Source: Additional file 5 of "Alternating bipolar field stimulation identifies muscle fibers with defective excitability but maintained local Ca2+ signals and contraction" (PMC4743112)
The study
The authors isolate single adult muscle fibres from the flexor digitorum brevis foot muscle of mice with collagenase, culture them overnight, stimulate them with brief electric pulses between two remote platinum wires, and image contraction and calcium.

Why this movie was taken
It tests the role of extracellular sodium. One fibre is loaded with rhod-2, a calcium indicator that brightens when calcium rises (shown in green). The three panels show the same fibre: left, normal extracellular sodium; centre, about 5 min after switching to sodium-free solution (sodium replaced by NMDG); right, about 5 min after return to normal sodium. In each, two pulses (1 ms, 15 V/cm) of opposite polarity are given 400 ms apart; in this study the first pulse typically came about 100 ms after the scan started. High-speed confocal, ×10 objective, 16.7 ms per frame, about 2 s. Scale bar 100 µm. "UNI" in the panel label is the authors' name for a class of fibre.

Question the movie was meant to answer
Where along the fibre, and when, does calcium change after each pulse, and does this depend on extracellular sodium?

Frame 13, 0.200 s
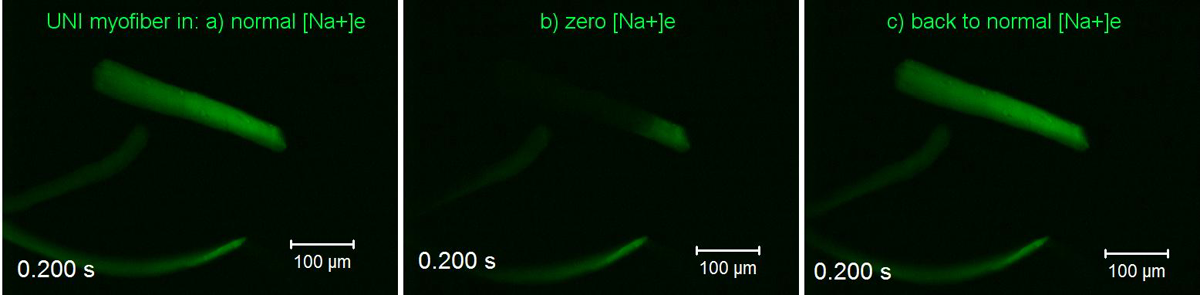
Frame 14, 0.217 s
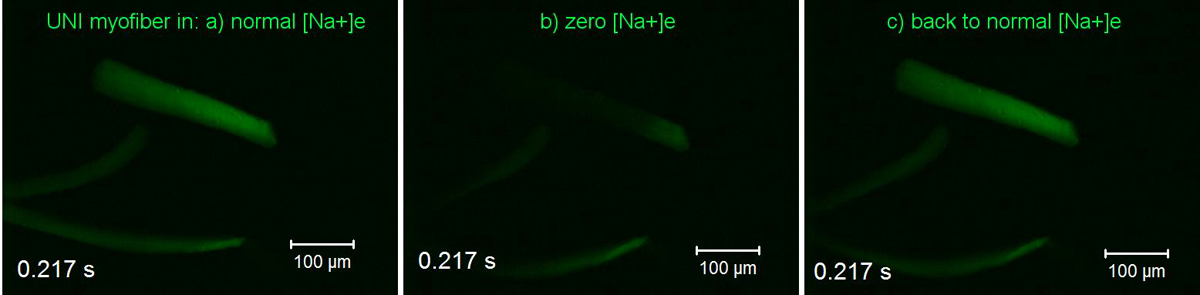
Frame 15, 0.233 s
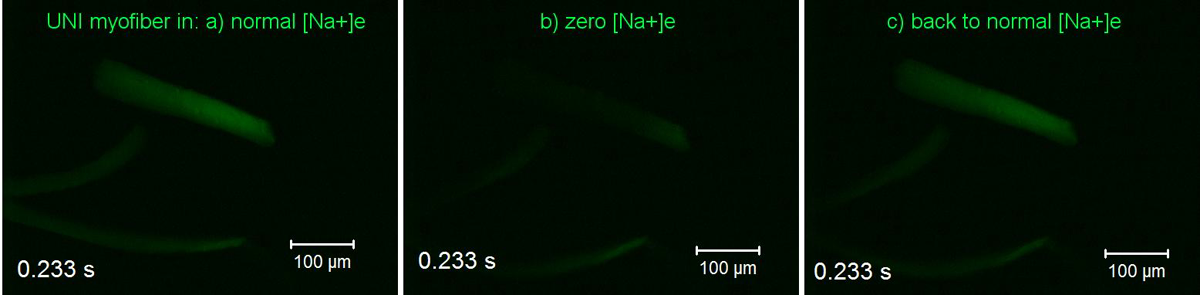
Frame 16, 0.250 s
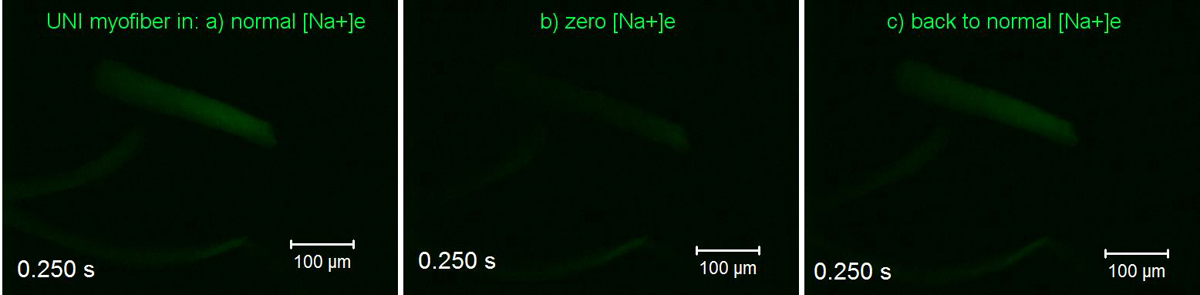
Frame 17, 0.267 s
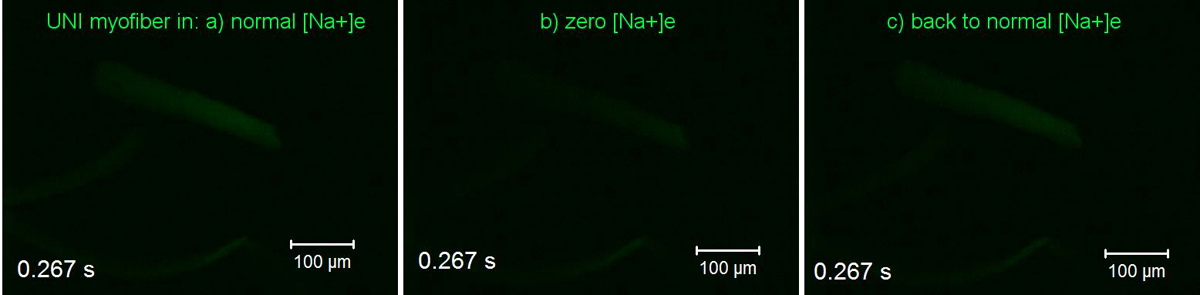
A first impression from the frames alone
Neighbouring fibres keep the sodium-free response pattern after sodium returns, while the main fibre recovers. Seen: in the first recording both neighbours brighten after both pulses. Without sodium and also after its return, they brighten after pulse 1, fading away from their visible ends, and stay dark in view after pulse 2. The main fibre regains full-length release to both pulses in the same dish. Inference: the neighbours' other ends lie outside the view or fade out at its edge, so darkness after pulse 2 need not mean no release. They may still respond locally at an unseen cathode-facing end. That would make this lasting loss of propagation, not loss of release, and recovery time would differ between fibres. Slow washout, sodium-channel inactivation by depolarisation, or damage could each cause it. The background predicts simple reversibility, so a UNI fibre may be converted for minutes into a polarity-dependent one.

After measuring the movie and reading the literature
Neighbouring muscle fibres stay impaired after sodium returns
About five minutes after sodium was restored in one dish, the featured muscle fibre again responded along its full length to both pulses, but two neighbouring profiles (possibly one bent fibre) that had also done so at the start still showed no visible response to the second pulse.

What cannot be tested comes first. This file holds one dish and one time point after wash-out, no voltage record and no control without sodium removal, and the neighbours' left ends lie outside the view. Cause, duration and hidden responses are therefore open.

What is seen is clear. Three profiles respond to both pulses in normal sodium: the main fibre and two neighbours. About 5 min after sodium returns, 1 of 3, the main fibre, again responds fully to both. The other 2 respond to pulse 1 but show nothing above noise in view after pulse 2 (0.2-0.5 units, against 5-25 at the start). Since the two converge at the left edge they could be one bent fibre, making it 1 of 2. The first reader's description is right.

Two corrections follow. The upper neighbour has partly recovered: its far half reaches 0.50-0.69 of the starting pulse-1 signal, against 0.13-0.23 without sodium. In the long neighbour this is not established; mid-fibre ratios overlap and only the extreme edge differs. Also, a fourth fibre was missed. It answers pulse 2 alone in all three recordings, so it is end-limited even in normal sodium, and it shows that the second pulse arrived with unchanged polarity. Focus, saturation and misalignment do not explain the result.

My reading, an inference, is that these neighbours release calcium where the field depolarises them but do not carry an action potential along the fibre. Near-normal tips and inward decay support it. The idea that their hidden left ends answer pulse 2 gained no support: the visible left edge stays at noise, and an end-response as wide as that after pulse 1 would need fibres far longer than the 329 µm main one. Such a response may be short-range or absent. Motion tracking was also uninformative.

Bath sodium was evidently back, since the main fibre recovered. Inactivated sodium channels are plausible: these cultures rest near -60 mV, in a range where mouse spikes fail steeply, and the printed Na-free recipe also lacks potassium. Against this, the source found no resting-potential difference between the fibre classes. Run-down remains a serious rival.

The paper prints the evidence in Fig. 4, measures only the main fibre, and calls the effect fully reversible. Figs 1, 3, 5 and 7 show no sodium wash-out. Ten searches found no report of such unequal recovery. It is a real caveat on a reversibility claim from one dish, and a new case of a known kind. Repeated pulses through 30 min of wash-out, with a wider view and untreated controls, would settle it.

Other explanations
1. Wash-out residue (0.25): FOR: partial P1 recovery in the upper fibre. AGAINST: main fibre fully recovered in the same bath, so low-margin fibres are also needed.
2. Depolarisation and sodium-channel inactivation, or low safety factor (0.45): FOR: recipe without K; resting potential about -60 mV in these cultures; steep spike failure from -65 to -52 mV in PMC8730720. AGAINST: no voltage measured; the source found no resting-potential difference between UNI and ALT fibres.
3. Damage or run-down unrelated to sodium (0.3): FOR: no time control; no visible left-end response. AGAINST: near-normal tip responses and resting signal; upper fibre moves back towards normal.
4. Missing or reversed second pulse in c (<0.03): AGAINST: main and fourth fibres respond.
5. Focus or movement (<0.03): AGAINST: matching resting signal and tip responses; 2 px shift.
6. One U-shaped fibre (about 0.2; affects the count, not the failure): FOR: the profiles converge at the left edge. AGAINST: edge lines would meet only about 80 px (about 125 µm) outside, which is not decisive; the sum would be about 650 µm in view plus the bend, long beside the 329 µm main fibre.
7. Neighbours were directly depolarised rather than propagating in a (<0.05): AGAINST: profiles for the two polarities nearly identical in a.

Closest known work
PMC4743112 (source, opened) is nearest: same movie and same UNI-to-ALT conversion by sodium removal or TTX. Left as new: the count of 2 of 3 initially uniform profiles in this field not restored at about 5 min, and the partial P1 recovery in the upper one. It already reports mixed fibre behaviour in low chloride (1 of 18 UNI to ALT; 4 of 19 ALT to UNI).
PMC8730720 (opened in part): depolarisation makes mouse muscle spikes and calcium transients fail over a narrow voltage range, with slow sodium-channel inactivation on prolonged depolarisation. Same kind of failure; raised potassium rather than sodium removal, and no spatial recovery map in the passages read.
PMC3441911 and PMC12021243 (not opened; title and abstract opening only): sodium-channel inactivation in critical illness myopathy; zebrafish muscle without action potentials.
Ten searches, which match titles and abstracts only, gave no report of fibre-specific incomplete recovery after sodium withdrawal.

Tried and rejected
Column-maximum profiles gave a false P2 signal of 14 at the upper tip in c (main-fibre light) and bad values near the clock; replaced. Patch tracking for hidden left-end contraction: the upper tip shifts up to about 5 px after P1 in c but only about 1 px, at noise, after P2; not decisive, since a quiet end of the main fibre also stays still; long-tip tracking was spoiled by the fourth fibre. Left-edge P2 signal as a sign of hidden release: none found. Long-fibre mid-profile as evidence of partial recovery: b and c overlap, claim dropped. U-shape test by extrapolation: undecided. Saturation, repeats, registration, focus and reversed pulse: rejected. Low-potassium searches gave nothing directly usable.

